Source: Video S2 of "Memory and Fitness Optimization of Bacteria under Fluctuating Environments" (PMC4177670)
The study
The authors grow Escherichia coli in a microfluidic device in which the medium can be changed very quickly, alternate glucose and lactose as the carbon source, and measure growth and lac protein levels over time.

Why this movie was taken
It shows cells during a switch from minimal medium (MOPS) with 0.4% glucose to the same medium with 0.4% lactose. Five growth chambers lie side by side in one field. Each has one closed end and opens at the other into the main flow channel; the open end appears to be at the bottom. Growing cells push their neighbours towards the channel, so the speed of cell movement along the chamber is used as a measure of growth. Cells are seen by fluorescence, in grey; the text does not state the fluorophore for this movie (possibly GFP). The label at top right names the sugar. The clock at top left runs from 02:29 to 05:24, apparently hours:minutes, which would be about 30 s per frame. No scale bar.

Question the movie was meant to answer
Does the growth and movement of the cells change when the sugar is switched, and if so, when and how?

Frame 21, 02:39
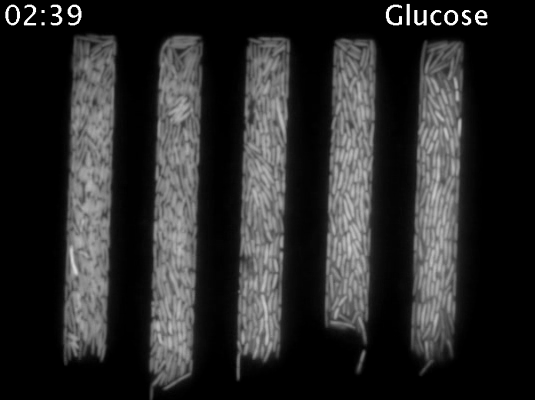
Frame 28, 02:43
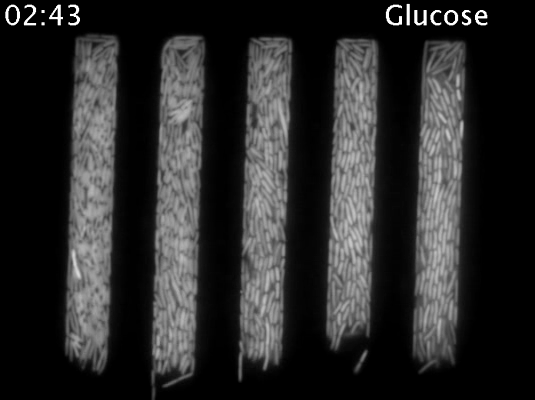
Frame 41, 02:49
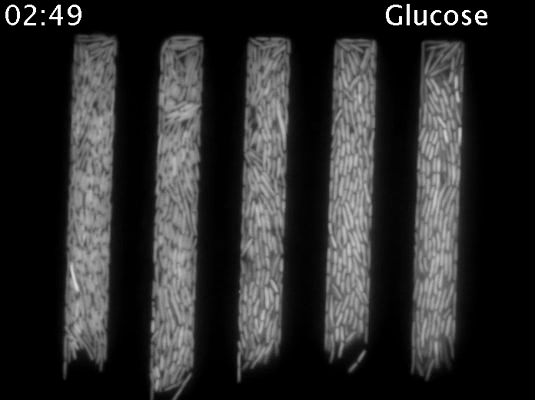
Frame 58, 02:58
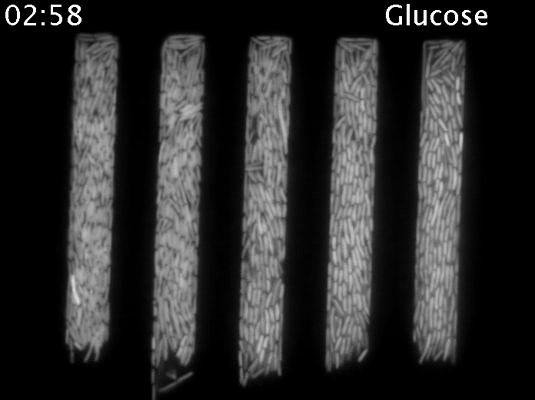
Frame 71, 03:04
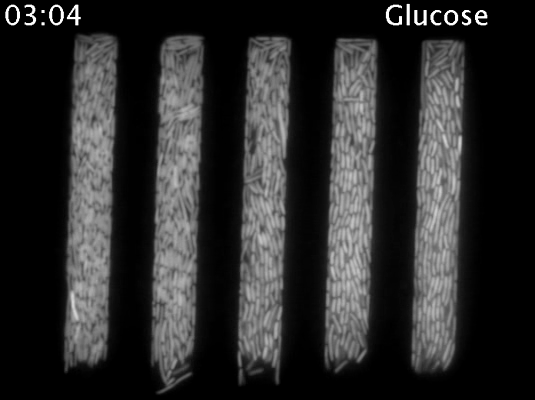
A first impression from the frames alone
A mouth corner that holds an obliquely tilted cell through almost the whole movie, including the sugar switch and repeated losses of the front. Seen: from about 02:39 to 05:24 nearly every sampled frame shows a rod at almost the same spot and tilt beside this corner. It is sometimes isolated, sometimes merged with the front, and sometimes paired with a parallel cell (around 04:45-05:14). Neighbouring front cells are shed many times meanwhile. Notes 3-5 treated this as a brief stranded cell with an apparent division; the long persistence was not described. Inference: either one surface-anchored lineage divides there and releases daughters to the flow, or the corner is a sticky or low-shear site that captures successive cells. In either case it is a cell outside the jam, exposed directly to the medium, whose length could report arrest and restart without the friction that confounds the colonies. During starvation it shows no obvious elongation.

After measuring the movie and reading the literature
One cell holds on near the chamber exit
One bacterium stayed held by its upper end near a chamber's exit for almost three hours, divided once and lost its sister, nearly stopped lengthening when the sugar was switched, and later resumed at about half its earlier rate.

What cannot be tested comes first: no other movie has cells, there is no control without a sugar switch, and nothing here shows what holds the cell. Everything below rests mainly on one cell.

The first reader saw a tilted rod beside the fourth chamber's exit through nearly the whole movie and asked whether it was one lineage or a site that catches passing cells. It is one cell (1 of 1 followed). At frame 1 it is the last cell along the right wall. When the front is torn away at frames 15-17 it stays, then swings to an oblique tilt while its upper end hardly moves, as a rod held at one end would. It divides; the lower half is gone between frames 48 and 49. The upper half was fitted in every later frame, and no exchange appears in the frames viewed. One division and one release were seen, not a series.

Its lengthening falls and returns around the sugar switch. In glucose the rate is 0.011 per minute over frames 51-98, near the published 0.0107, though 0.0074 if the overlapped frames to 122 are included. It is then near zero, creeping at 0.001, and restarts around frame 280, about 79 minutes after the switch, at about 0.005. At 22 px it is still shorter than its mother at division (25.6 px). By the same kind of fit its own colony restarted at frame 234, about 23 minutes earlier. That, and neighbours spoiling the fit in frames 100-165, count against using it as a clean readout.

The corner is not shown to be special. Five other held cells were noted in chambers 2, 3 and 5. In late lactose, of four measured, this one lengthened, one probably did, and two did not. One of those two, a dim rod in chamber 3, also failed to lengthen in glucose, but its identity through crowded frames is inferred.

The holding force is open. The strain lacks flagella, type 1 fimbriae and Ag43, and Fig. 1B draws walls beyond the packed fronts. The cell may therefore lie inside the mouth, wedged or sheltered; this is inference.

The parts of the paper that I read and Figs 1, 2, S2 and S3 do not discuss exit cells. Figs 3-5 and S1 were not opened. The movie's arrest runs longer than the 35 minutes of Fig. 2A, unexplained. Hubert et al. describe asymmetrically attached dividing cells beside attached non-dividers; Boulineau et al. describe single-cell arrest and late restart in this shift. What remains new is one cell's record, of modest interest.

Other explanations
1. Site catching successive cells: against, no exchange in viewed frames and a continuous fitted end position; for, other cells are held near exits. 0.03 for this cell; general retention near exits remains open.
2. Lineage releasing many daughters: 1 division and 1 release seen in 175 min. The parallel cells at about frames 121-171 and 261-316 appear to come from the colony, so repeated shedding is not supported. 0.03.
3. Fixed bright spot or stabilisation artefact: against, it swings, divides and lengthens. Under 0.01.
4. Dead cell: against, it divides and lengthens. The chamber 3 rod may be dead or dormant; untested.
5. Clean, friction-free reporter of lag: not supported. Neighbours touch it and spoil the fit in frames 100-165, it restarted about 23 min after its colony, and at most 2 of 4 held cells lengthened in late lactose. Its lactose/glucose rate (0.4-0.5) resembles chamber 4's (about 0.3-0.5) while the other four chambers are at 0.8-1.8; with one cell this may be chance.

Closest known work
Nearest: PMC11263347 (passages opened), Hubert et al. 2024. E. coli attached under flow: dividing cells attach asymmetrically, non-dividing cells adhere by both poles. Same: an asymmetrically held dividing cell beside held cells that do not lengthen. Differs: chamber exit, sugar switch, adhesin-deleted strain; the chamber 3 rod swivels, which does not fit two-pole adhesion.
PMC3640066 (passages opened), Boulineau et al. 2013: single-cell arrest and restart from glucose to lactose, recovery 79 min on average and up to hundreds of minutes, about 5% not resuming. Same: single-cell arrest and late restart. Differs: cells under a gel, lac reporter.
PMC5938360 (passages opened): E. coli sticking to PDMS channel walls, with sudden releases. Differs: no sugar switch.
PMC6274349 (passages opened): adherent filaments in flow. Differs: filaments.
Left as new: only this one cell's record at a chamber exit through the switch. No new mechanism is shown.

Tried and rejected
Patch-correlation score for ten corners: chamber 4 right was highest in both growth phases (0.97, 0.98), but others reached 0.95 in glucose and 0.90 in late lactose, and in starvation chamber 5 right tied it at 0.98; packed cells score high too, so it does not establish a special corner. Free-width fit gave neighbour-biased lengths. Fits of the chamber 3 rod after frame 303 and of the chamber 5 and chamber 2 cells before about 274 jumped or stuck and were not used; the chamber 3 rod was refitted at 12 selected times only.

